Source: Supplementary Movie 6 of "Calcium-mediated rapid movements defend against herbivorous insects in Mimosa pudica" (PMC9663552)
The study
The authors made transgenic Mimosa pudica, the sensitive plant, expressing the calcium indicator GCaMP6f. They image cytosolic calcium, record electrical signals and film leaflet movement after touch, wounding or insect feeding, and test what calcium and movement do for the plant.

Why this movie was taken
It is a drug-treatment test, to be compared with an untreated wounded leaf in another movie. The cut leaf was pretreated through its petiole with La3+, a calcium channel blocker (concentration for this movie not given in the text at hand). The leaf is seen from its lower side under a widefield fluorescence microscope: leaflets in rows along a central stalk (rachilla), with a tertiary pulvinus at the base of each leaflet. One panel; GCaMP6f fluorescence in false colour, apparently black and purple for low, red to yellow-white for high (no colour bar). An arrow labelled 'wounding' marks the leaflet cut with scissors. Printed clock 0.0 to 30.1 s, 186 frames, about 0.16 s apart. No scale bar visible.

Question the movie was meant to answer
In a La3+-treated leaf, does the calcium signal change after wounding, and if so where and when, and do the leaflets move?

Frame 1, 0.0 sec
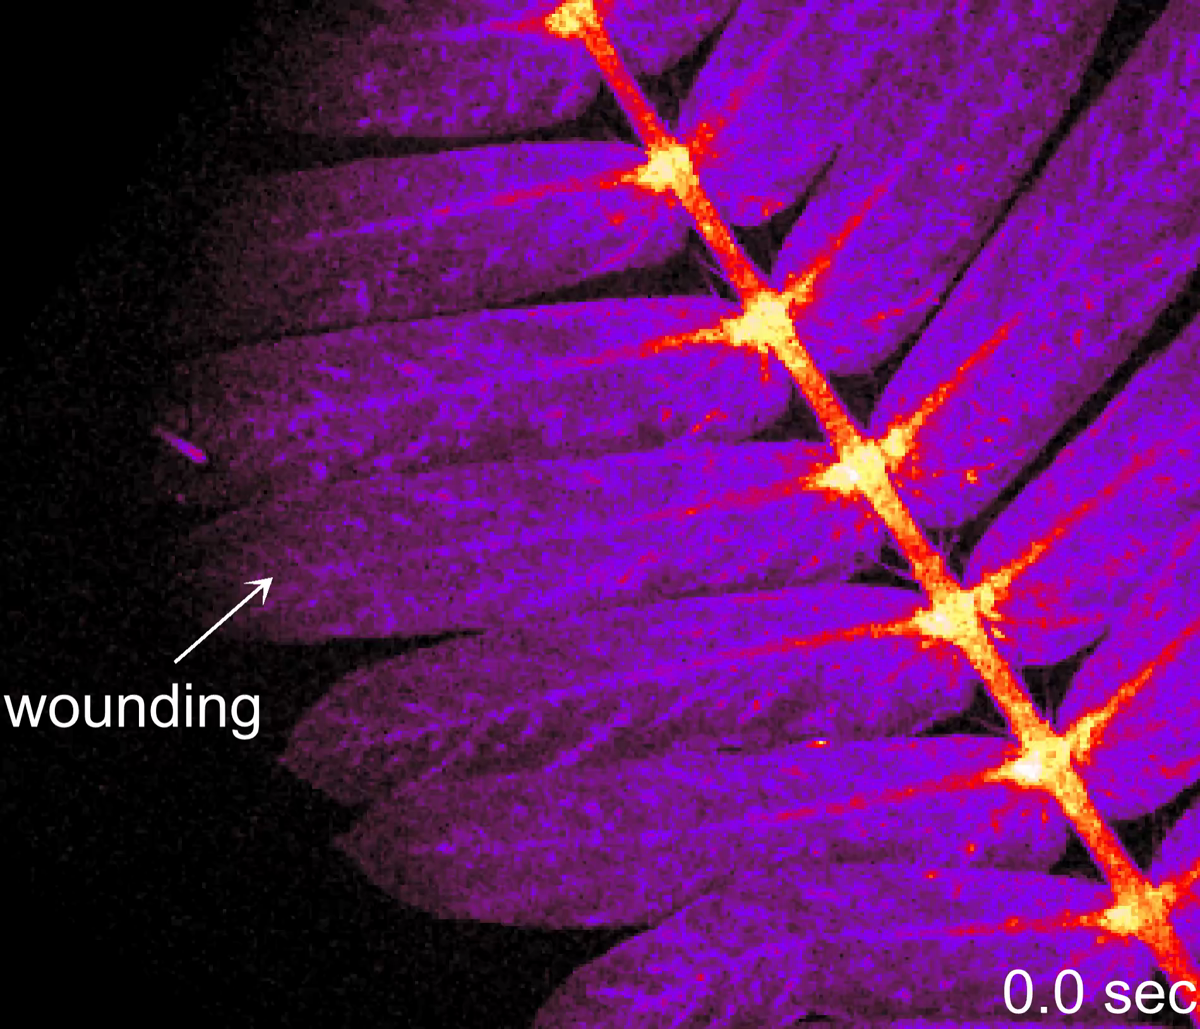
The leaf is at rest, its leaflets held open by turgid motor cells in the tertiary pulvini. Paired leaflets lie spread along the rachilla, with no gap or torn edge at the tip marked for cutting. GCaMP6f fluorescence is strongest in the pulvini, then the rachilla and midveins, and weak in the blades. This is the baseline: the pulvini are thick and packed with small cells, and reporter expression or autofluorescence may also differ, so their brightness does not by itself mean higher resting calcium. Only a change from here will report a calcium rise.

In untreated Mimosa, wounding is known to launch calcium and electrical signals that travel through the veins to the rachilla and into the pulvini. Motor cells there release potassium and chloride, water follows, and the uneven turgor loss folds leaflet pairs together toward their upper side, away from this lower-side view.

La3+, drawn up through the petiole, should block calcium entry through plasma-membrane channels, though the frame cannot show how far it has spread. The cut therefore tests which steps need that entry: a local rise at the wound, its spread along the vein, the pulvinus response, or the folding itself.

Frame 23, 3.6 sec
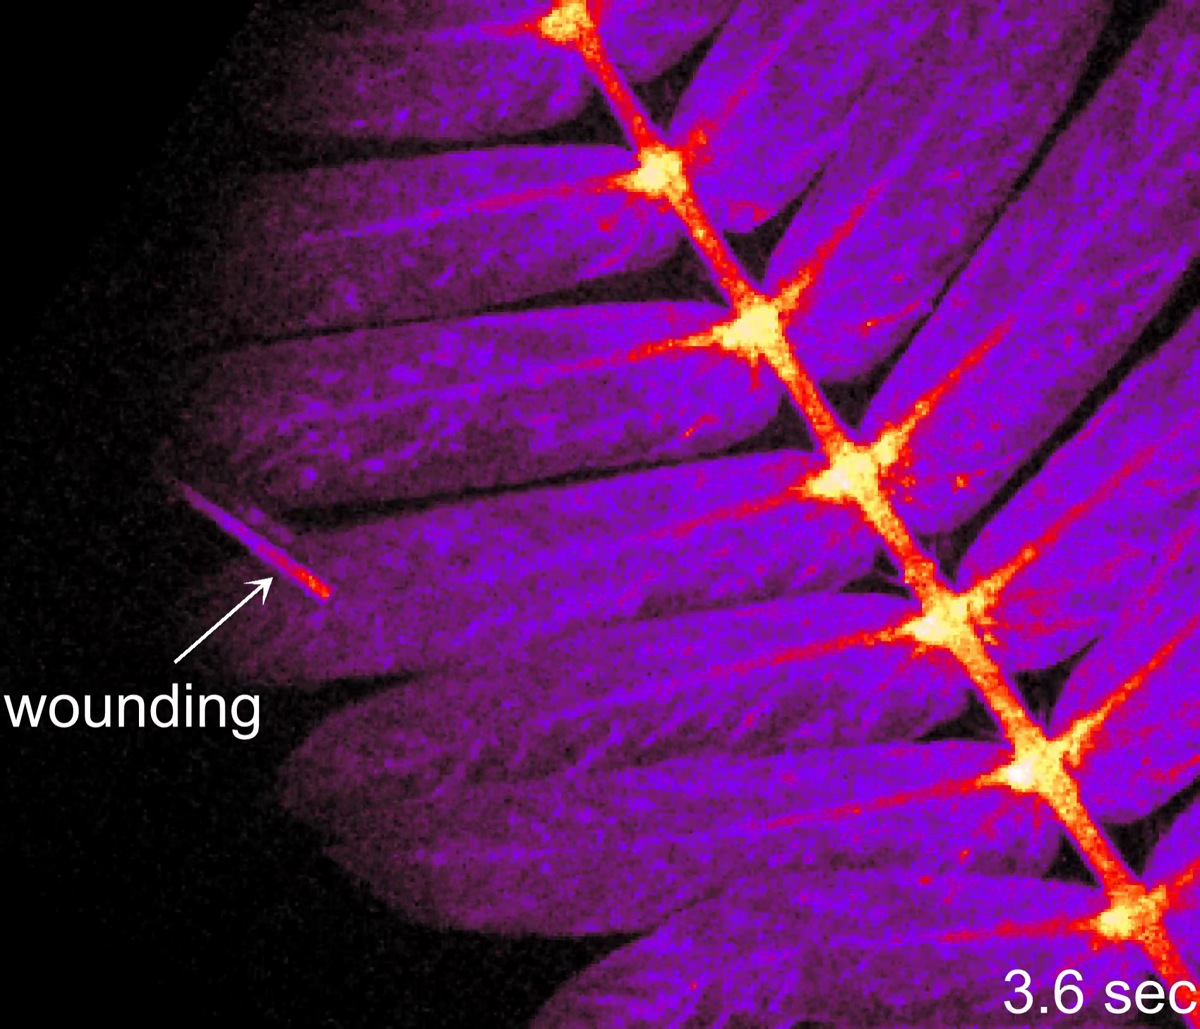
The leaf has not yet answered: cytosolic calcium stays near baseline while the target leaflet is being touched and pushed. The bright streak crossing its tip is the scissors catching light, not GCaMP6f signal. It slides in from outside the leaf and its brightness moves with the tool, while the blade tissue beside it and the midvein behind it stay at resting level.

Between 2.9 and 3.6 s the target leaflet swings away from its neighbour, opening a gap between them, and the rachilla shifts slightly as well. This is probably passive bending under the scissors, because it coincides with the tool's movement and the leaflets still lie broad and open, with no calcium rise in the pulvini. No severed edge is clear yet.

In untreated Mimosa, touch alone can trigger leaflet folding. The silence here fits La3+ blocking calcium entry, but a contact too gentle to excite the cells would look the same. The completed cut is the stronger test.

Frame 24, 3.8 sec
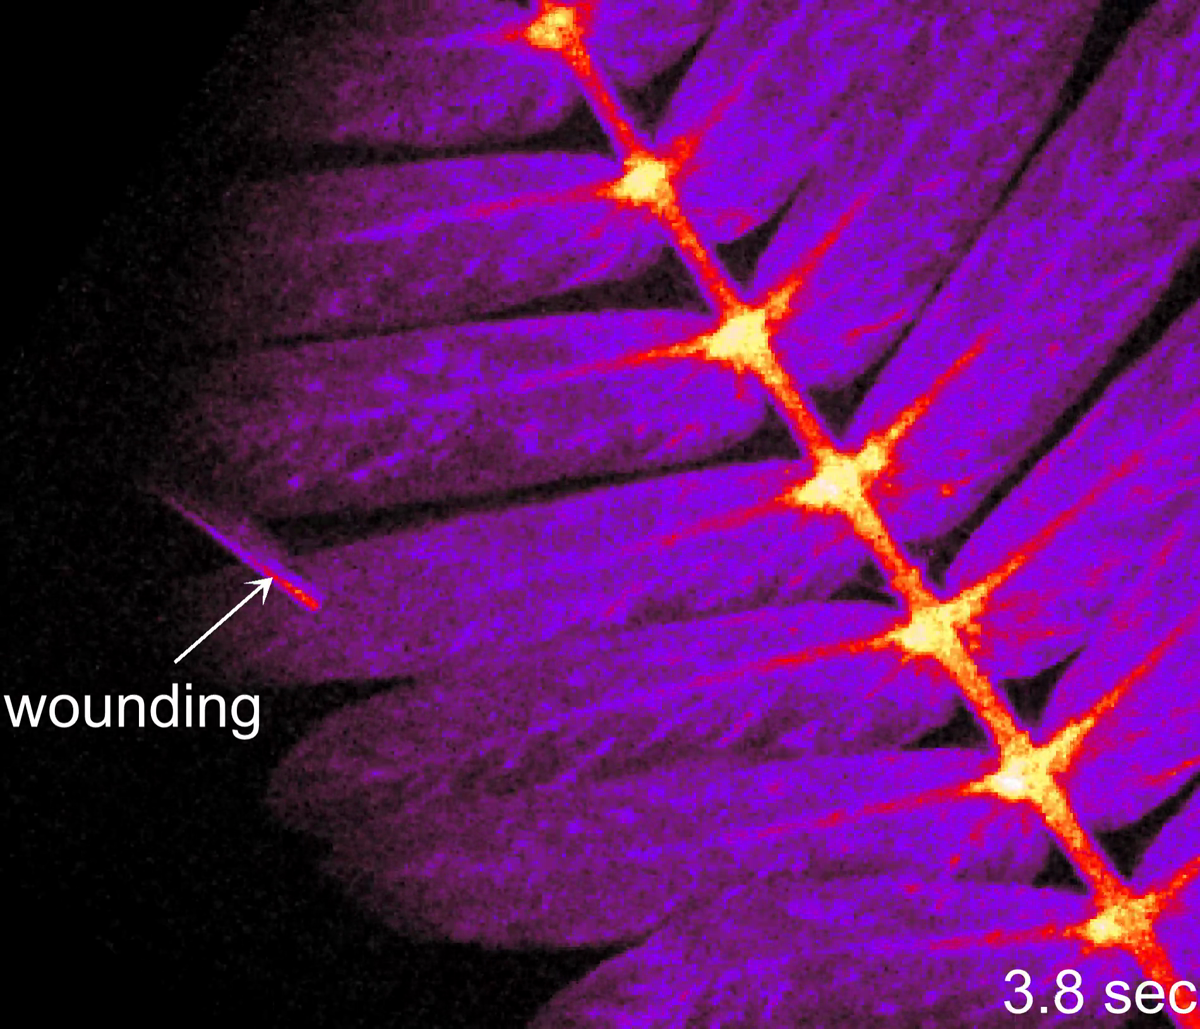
The leaf is still being moved by the scissors rather than moving itself. In about 0.16 s, the rachilla, its pulvini and their leaflets all shift together toward the side being cut, while the leaflets keep nearly the same angles to the rachilla and stay broad and open. Folding would instead bend each leaflet at its own pulvinus, bringing pairs together as motor cells lost turgor. The shared shift therefore probably reflects the blades tugging on the target leaflet, with the pull passed through its midvein and pulvinus to the rachilla.

Cytosolic calcium shows no clear rise: GCaMP6f signal does not brighten beside the blades or advance along the target midvein, and the pulvini stay near their resting level. Small differences along the veins are within frame-to-frame flicker and movement. The tip is not visibly severed, so this silence tests La3+ against handling and pulling, not yet against a confirmed wound.

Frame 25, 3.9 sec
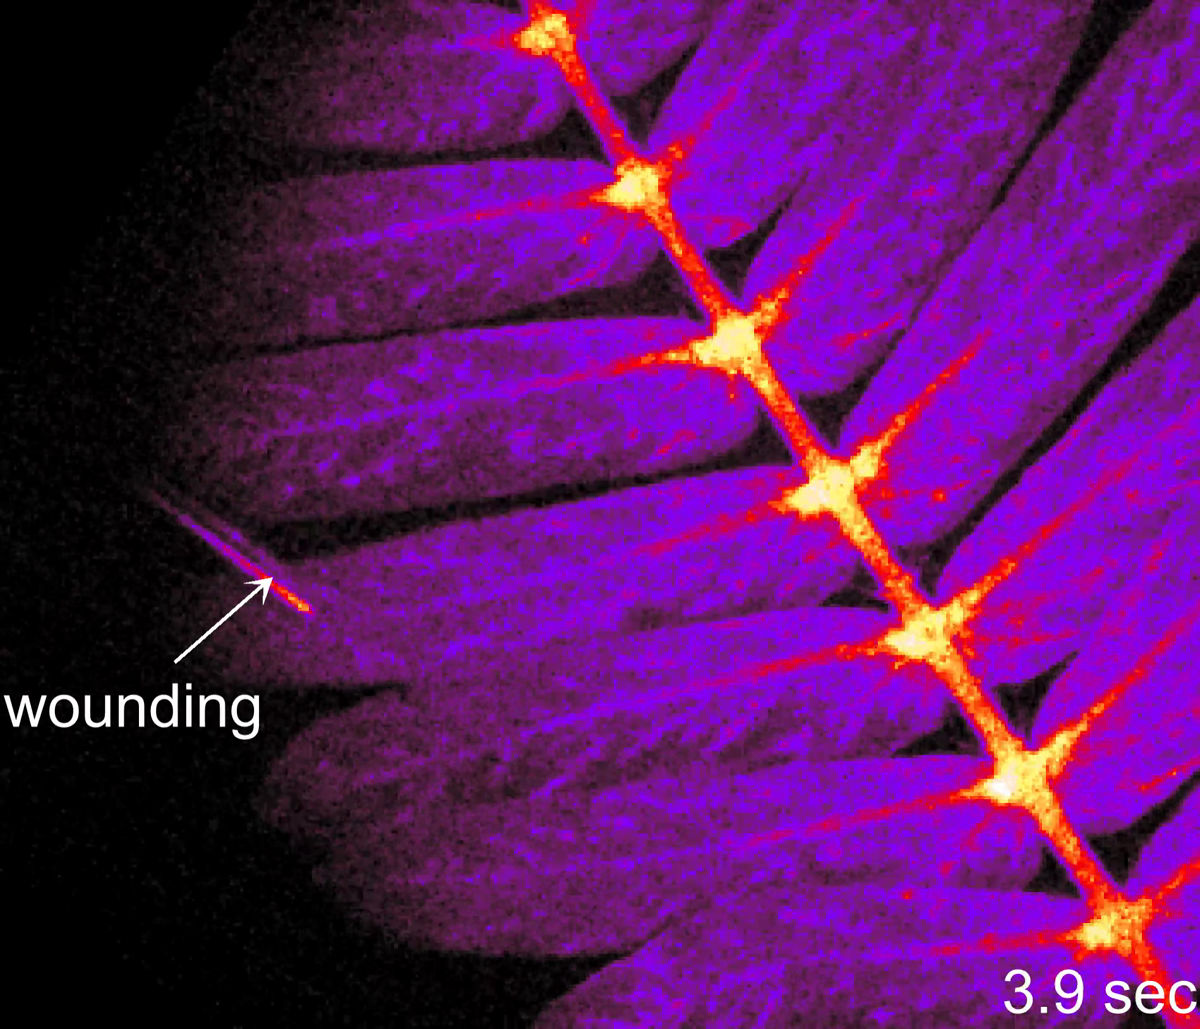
The leaf is still being pulled as one piece, with no calcium response or self-driven folding. The rachilla and its pulvini shift a little further toward the cut side, carrying the leaflets with them at nearly unchanged angles. The shift looks slightly smaller toward the lower end of the rachilla, probably its base judging by the forward lean of the leaflets. That would fit a leaf held by its stalk while the scissors drag on one leaflet.

GCaMP6f signal stays at its resting level beside the blades, along the target midvein and in the pulvini; the bright line at the tip is still reflected light from the tool. No severed edge can be made out.

This 0.16 s of silence says little about La3+ yet. If the blades have only just closed, even an untreated leaf would need time to carry a signal along the vein to its pulvinus.

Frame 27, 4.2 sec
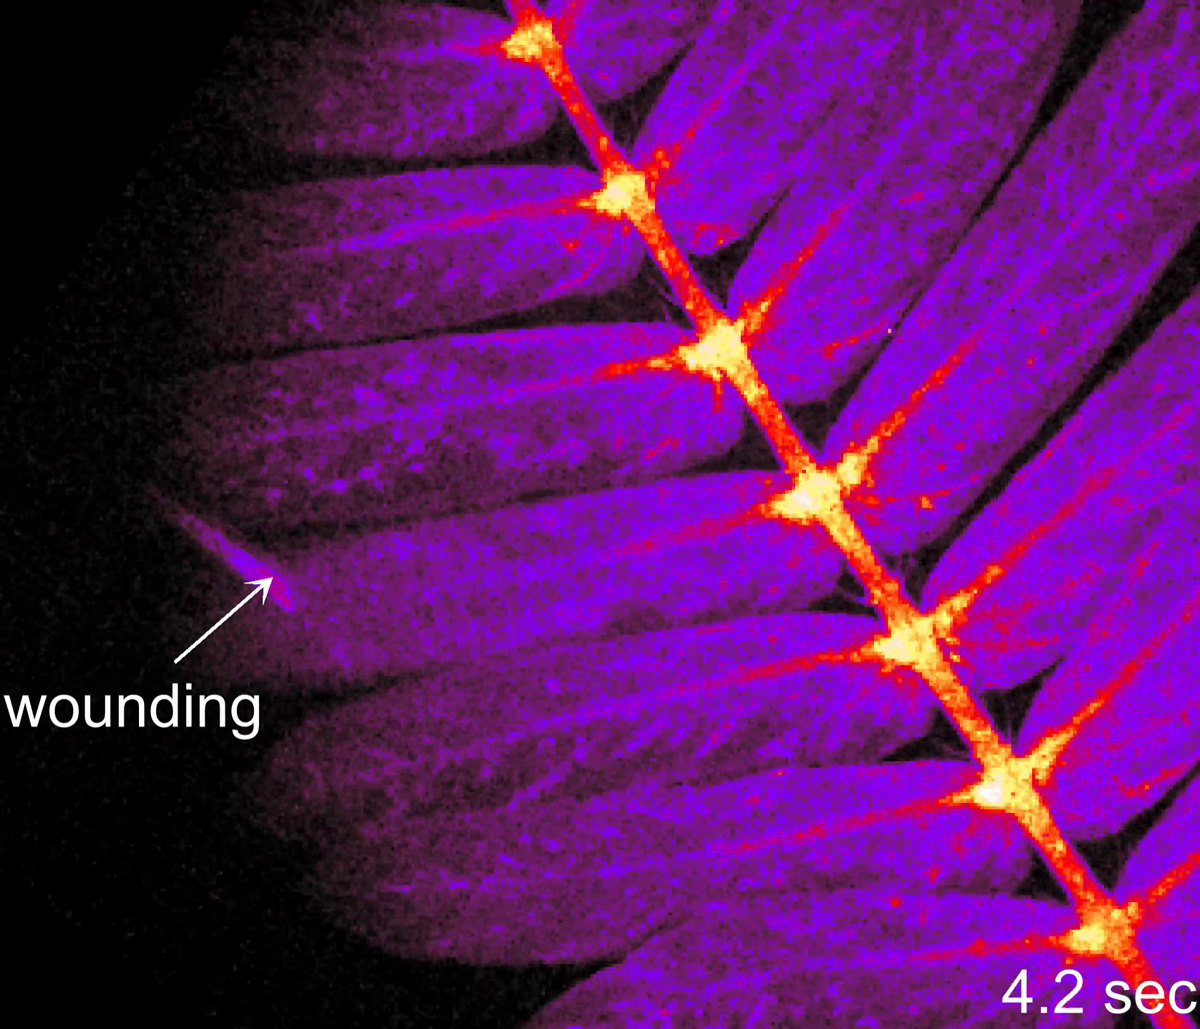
The target leaflet swings back toward the neighbour it had been pushed away from, probably as elastic recoil when the scissors' sideways push eases. The gap between them, widest near 3.7 s, narrows to roughly half by 4.2 s but is not yet closed, while the scissors' reflection dims. This reversal supports the earlier reading of passive bending. Turgor-driven folding is unlikely: the opposite leaflet does not fold with it, and the blade stays broad and open. The rachilla, however, keeps drifting toward the cut side with its pulvini and leaflets, so the leaf is not back at rest and some pull or delayed settling continues.

Cytosolic calcium still shows no rise. GCaMP6f signal neither brightens beside the blades nor advances along the target midvein, and the pulvini hold their level; slightly crisper veins and hairs fit a small focus change. The recoil may mean the blades have closed, but no severed edge is clear, so the start of the wound remains uncertain.

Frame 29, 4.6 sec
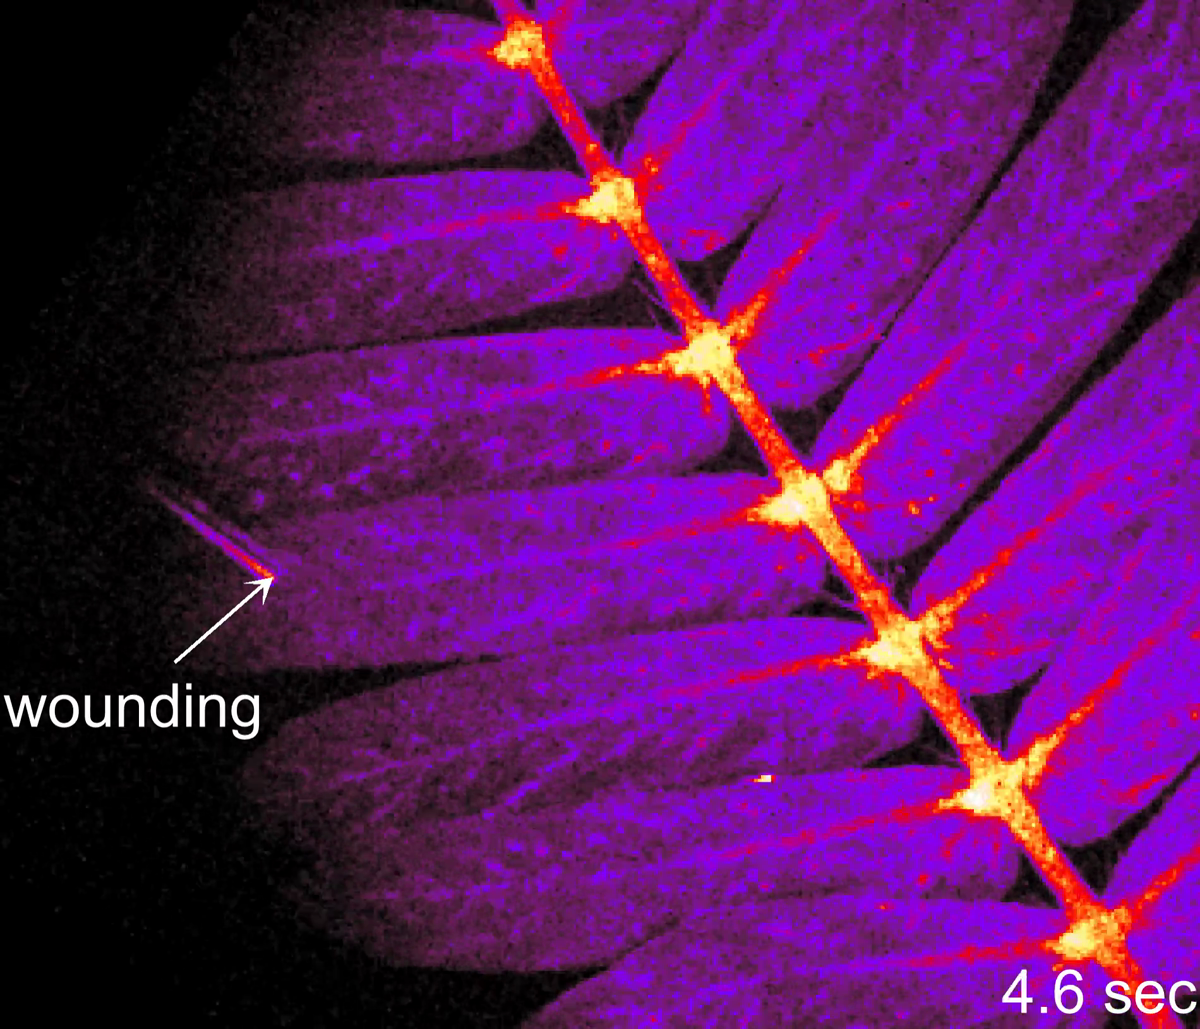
The leaf is still being dragged passively, and no cell response to wounding has begun. The rachilla and its pulvini move steadily further toward the cut side, by about the same amount in each 0.16 s and almost equally at the target leaflet's node and at the nodes to either side. The pull therefore carries this stretch of the leaf as one piece and does not bend it at the target node. There, the opposite leaflet's pulvinus looks a little more separated from its partner, probably from strain or tilt: that leaflet stays broad and open, so its motor cells show no clear turgor loss. The gap beside the target leaflet has now closed, completing its swing back.

The target midvein can be followed a little further toward the tip, but this is probably focus rather than rising calcium: neighbouring leaflets sharpen too, and no brightening front spreads from the blades. GCaMP6f signal in the pulvini does not rise. The tip still shows no clear severed edge, and the tool remains there, so the cut's timing, and thus La3+'s effect on a wound signal, stays unresolved.

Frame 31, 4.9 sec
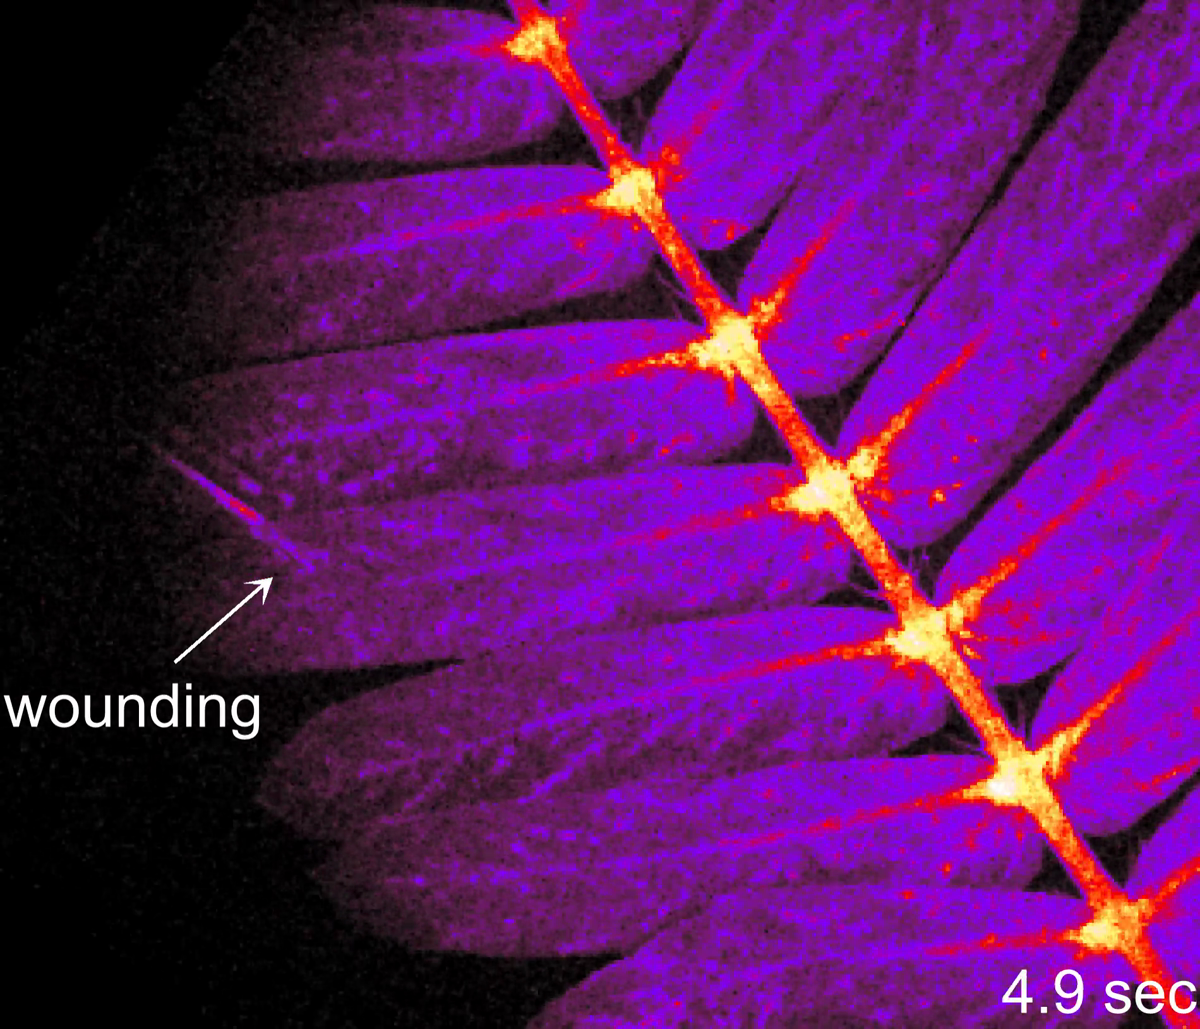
The leaf now swings back as one piece, reversing its drift toward the cut side, and the wound itself comes into view. The rachilla barely moves until 4.7 s, then shifts quickly away from the scissors by 4.9 s, carrying its pulvini and leaflets at nearly unchanged angles. This is probably elastic recoil as the blades let go. The leaflets are not bending at their own pulvini, as turgor loss would make them do.

Where the blades lay, a thin dark slit now crosses part of the target leaflet's tip, running inward from the margin that faces the pinna tip, so this tissue has been cut. Its edges are brighter than the same tissue at rest. That could be calcium entering torn cells, or simply a torn edge scattering light, since it is there as soon as the slit can be seen. Tissue beyond the slit remains attached, and the slit seems to stop short of the midvein, so this is a nick rather than a removed tip.

The opposite leaflet's pulvinus blurs into its partner at 4.7 s and separates again at 4.9 s, so the gap noted earlier is better explained by tilt or focus than by lasting strain. No GCaMP6f front leaves the cut, and the pulvini do not rise above baseline.

